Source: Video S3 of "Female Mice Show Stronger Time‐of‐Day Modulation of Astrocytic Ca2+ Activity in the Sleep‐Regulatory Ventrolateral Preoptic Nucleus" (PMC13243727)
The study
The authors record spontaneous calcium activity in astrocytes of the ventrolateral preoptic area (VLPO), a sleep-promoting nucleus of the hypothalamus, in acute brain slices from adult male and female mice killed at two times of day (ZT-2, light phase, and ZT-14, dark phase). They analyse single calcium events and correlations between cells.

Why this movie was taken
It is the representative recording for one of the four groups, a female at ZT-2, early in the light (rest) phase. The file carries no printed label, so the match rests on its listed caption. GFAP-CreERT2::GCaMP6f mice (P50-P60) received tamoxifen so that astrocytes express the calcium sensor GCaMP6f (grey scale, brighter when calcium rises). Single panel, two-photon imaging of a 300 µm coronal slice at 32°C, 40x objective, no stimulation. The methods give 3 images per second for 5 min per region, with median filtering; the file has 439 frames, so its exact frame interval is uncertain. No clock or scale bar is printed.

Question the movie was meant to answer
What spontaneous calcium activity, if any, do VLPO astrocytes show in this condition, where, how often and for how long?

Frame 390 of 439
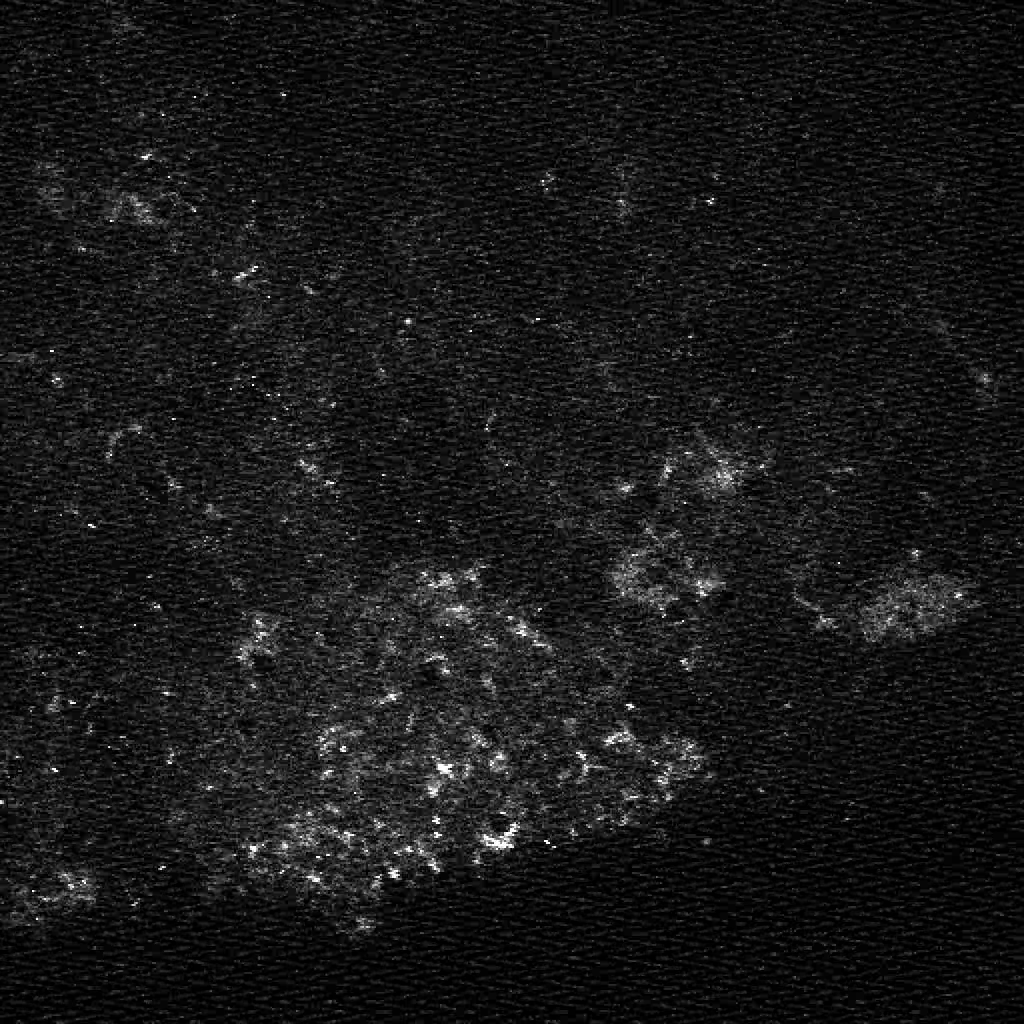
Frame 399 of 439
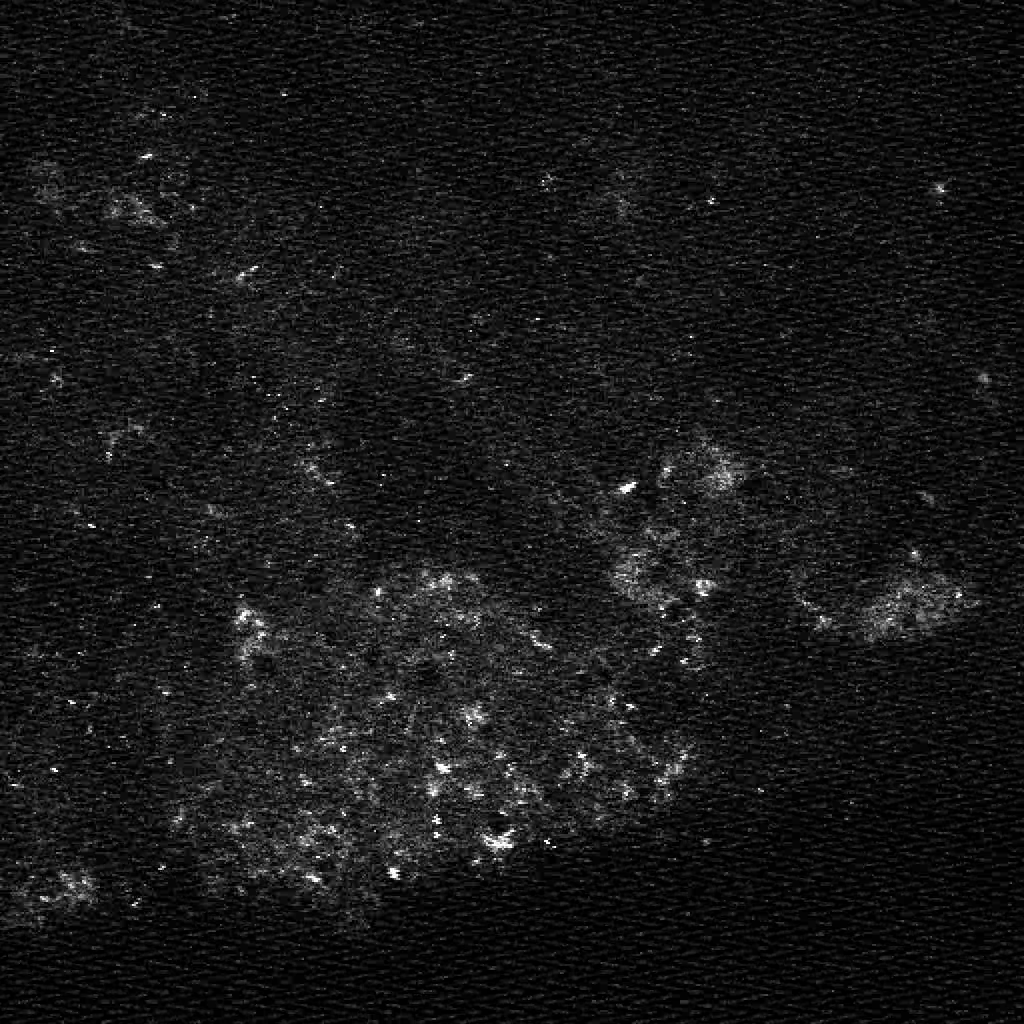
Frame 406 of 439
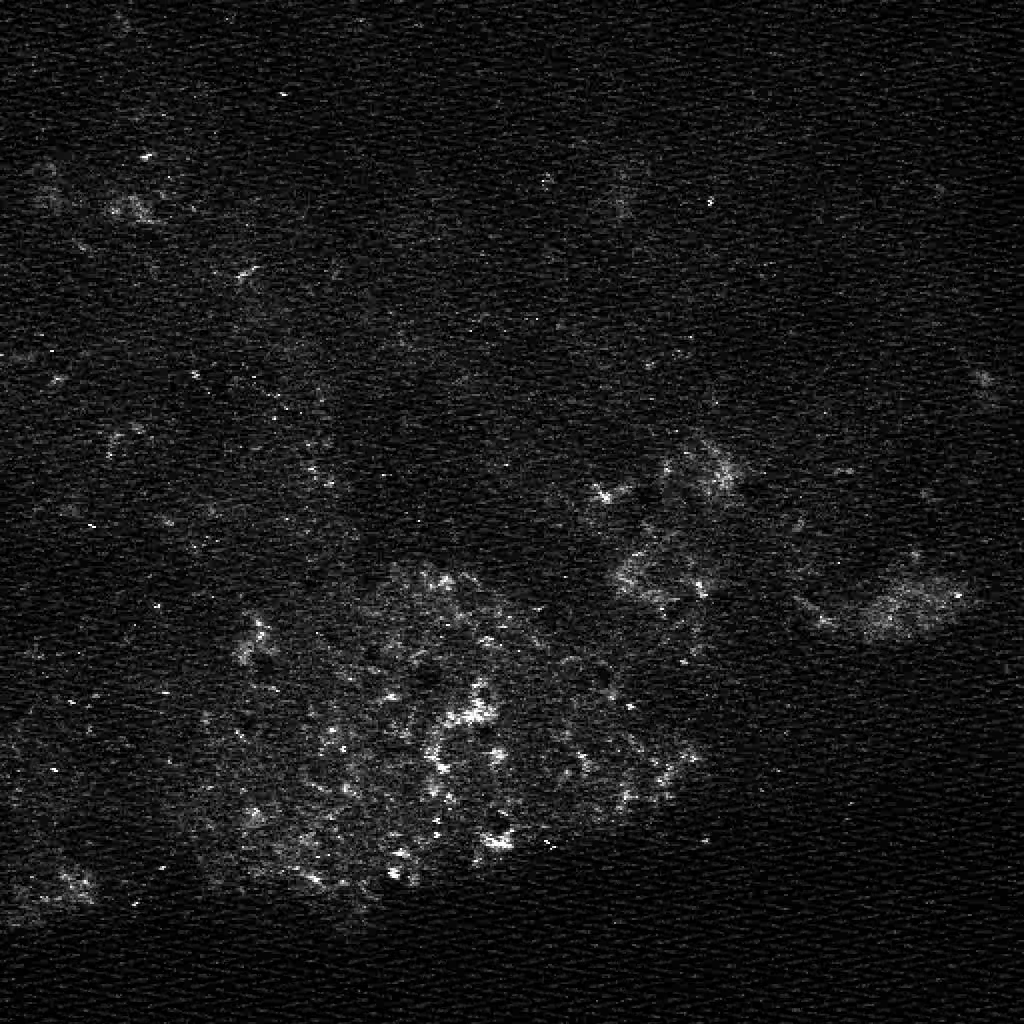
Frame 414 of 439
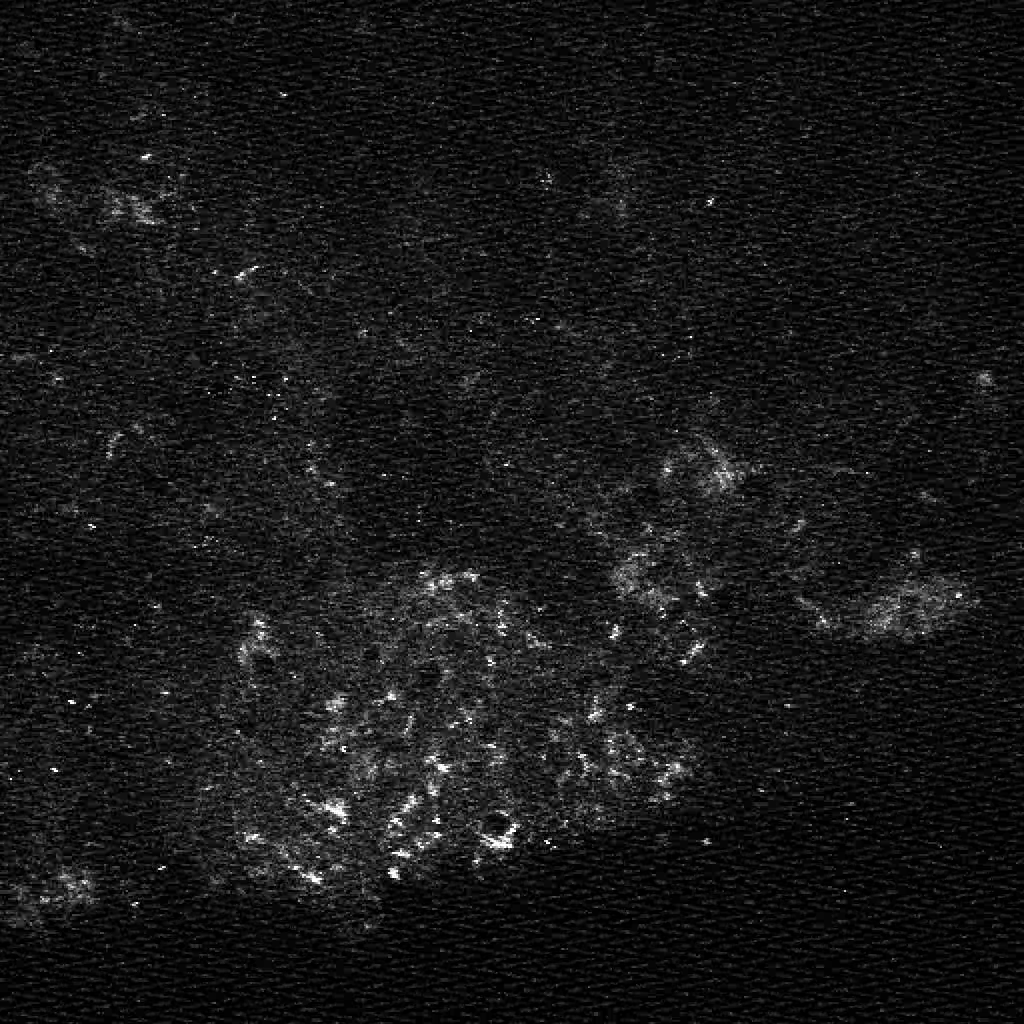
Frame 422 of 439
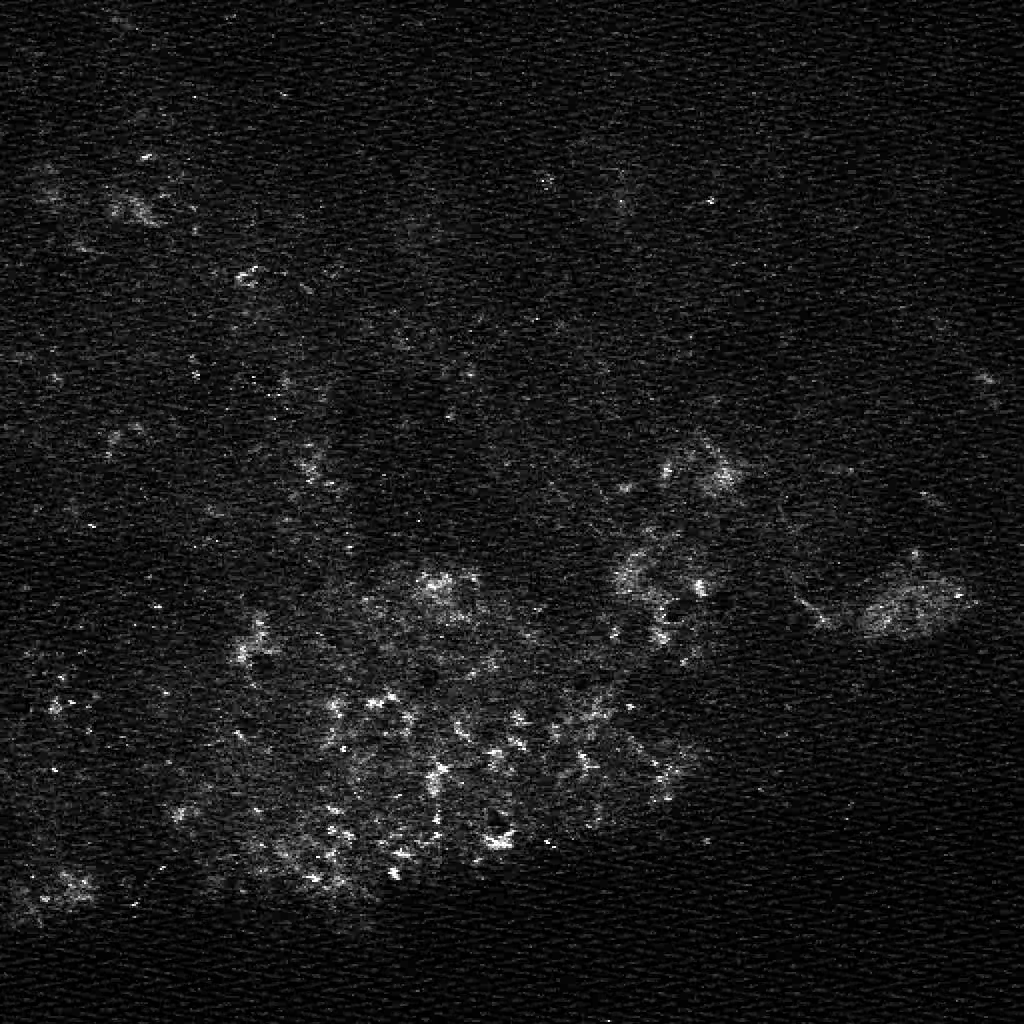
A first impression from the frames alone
One branch carries calcium signal in both directions, from more than one start site. Seen: signal ran from the constant spot along an oblique stretch around frames 392-397. At frame 406 a nearly continuous arc joins the patch above to the spot, having filled toward it. By frames 413-414 the upper arc has faded and an oblique stretch beyond the spot is lit. Inference: several initiation sites can recruit the same branch, and the spot acts as a junction that signal reaches, pauses at and leaves. The handover after about 3-5 s, with the origin already dark, suggests a travelling local event rather than a whole branch rising together. Gaps in the lit path leave staggered independent microdomains possible.

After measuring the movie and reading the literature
Short astrocyte stretch lights in both directions
On one very short stretch of astrocyte in a brain slice, signal onsets ran one way in three calcium events and the other way in two (five of nine events), while the longer relay through a bright "junction" that the first reader saw is not supported.

Three tests that would settle the claim cannot be run: a membrane label to show that the arc is one process, volume imaging to follow signal out of plane, and store or entry block for mechanism. One that could be run came out against it: field-wide, ordered three-point sequences at 16 px steps are no commoner than in shuffled data (0.50 vs 0.50).

The first reader proposed that one astrocyte branch carries calcium signal both ways through a constant bright spot. Pieces of that are real but do not assemble as described.

What is there. Around frame 406 a nearly continuous arc joins an upper patch to the spot, and at 412-417 an oblique stretch below the spot lights while the arc fades. At 392-400 a separate patch right of the spot lights. Drift is about one pixel over the movie.

What is not. The 392-400 signal runs right and down, the 412-417 stretch left and down, so they cannot show one branch used in two directions. The patch near the spot rises as a unit, within 0.4 frame. The arc does not fill steadily toward the spot: its middle leads and its two ends follow near 405. The spot shows no transient in this window, and the site below it rises within a frame of the arc end. The last leg down the oblique stretch is ordered (408.0, 412.5, 413.9), but shuffled onsets reproduce such chains often (P=0.15-0.27).

What the check added. I counted every event on the lower arc: 9. Over ~15 px, 5 are ordered, 3 downward and 2 upward; 2 are near-simultaneous and 2 incomplete. Over ~24 px only 3 stay ordered (1 down, 2 up), 1 is unordered and 5 are incomplete. Both directions survive added noise in 99% and 92% of resamplings. The stretch was chosen after viewing, its sites lie 6-9 px apart, and blur can grade them. Across the field, onsets are linked over 8-16 px with growing delay and hardly beyond 24-32 px. Local spread with variable start sites fits best (~50%), with staggered neighbours close behind (~40%).

Limits. Seen: onset order on one stretch in one movie. Inferred: about 0.3 µm per pixel. Untested: continuity, cause, mechanism, speed.

Context. The source paper pools each cell into one trace and plots no direction within a process. Spread along astrocyte processes, with local activity that defies one direction, is already described (PMC11089000; PMC8216559). This is a modest new case of a familiar behaviour.

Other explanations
(1) Staggered independent microdomains: ~40% for the arc, ~75% for the long 400-414 sequence. For: the arc's middle leads in 400-409; shuffled onsets in frames 300-439 reproduce below-spot to oblique stretch with P=0.27 and arc end to oblique stretch with P=0.15; tile-shuffled movies hold as many "moving" events as the real one (70.8 vs 67; an insensitive test). Against: graded onsets at four points in three events.
(2) Several processes or cells crossing in one plane: ~40%, compatible with either reading. For: the 392-400 and 412-417 paths diverge. Nothing here excludes it.
(3) Spot as a junction where signal pauses: ~5%. No transient in the window, and the site below it rises within a frame of the arc end. Its one rise at 219.5 counts for it. Most of its pixels are unsaturated.
(4) Motion, focus or display artefact: <3%.
(5) Whole branch rising together: ~10% for the arc; 2 of 9 events are near-simultaneous, and the 392 patch rises within 0.4 frame.

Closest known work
Nearest opened: PMC11089000 (Rupprecht 2024; passages). Delay maps in hippocampal astrocytes in vivo show seconds-long spread along processes, on average from distal processes to soma, beside local activity that does not fit that direction. Same: slow ordered spread along processes, variable between events. Differs: averaged direction, other region, awake mice. Left as new: event-by-event opposite order on one short stretch in VLPO, in one field.
PMC8216559 (review 2021; passages): local events may stay local or spread to larger processes; event-based tools measure propagation. No VLPO case.
PMC5908897 (3D imaging guide 2018; passages): many tiny non-propagating events, which supports the staggered-microdomain rival.
PMC6858541, tried from memory as the AQuA paper, was not in the collection. PMC11649242, PMC6284150 and PMC6726244 were seen in search only, not opened.

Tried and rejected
3D component displacement against tile-shuffled movies: came out against (67 real vs 70.8 null) but merges long events. Kymograph slope fits: some merged separate events, so replaced by site onsets. A reverse pass on the oblique stretch at 378-387: outer points only 3.2 and 1.3 sd, not claimed. Five-site chain from upper patch to oblique stretch: not recovered by the detector (merged onset), so its null P=0.015 is not evidence. The 217 event, earlier listed as a weak upward pass, is near-simultaneous in the systematic count and is dropped.

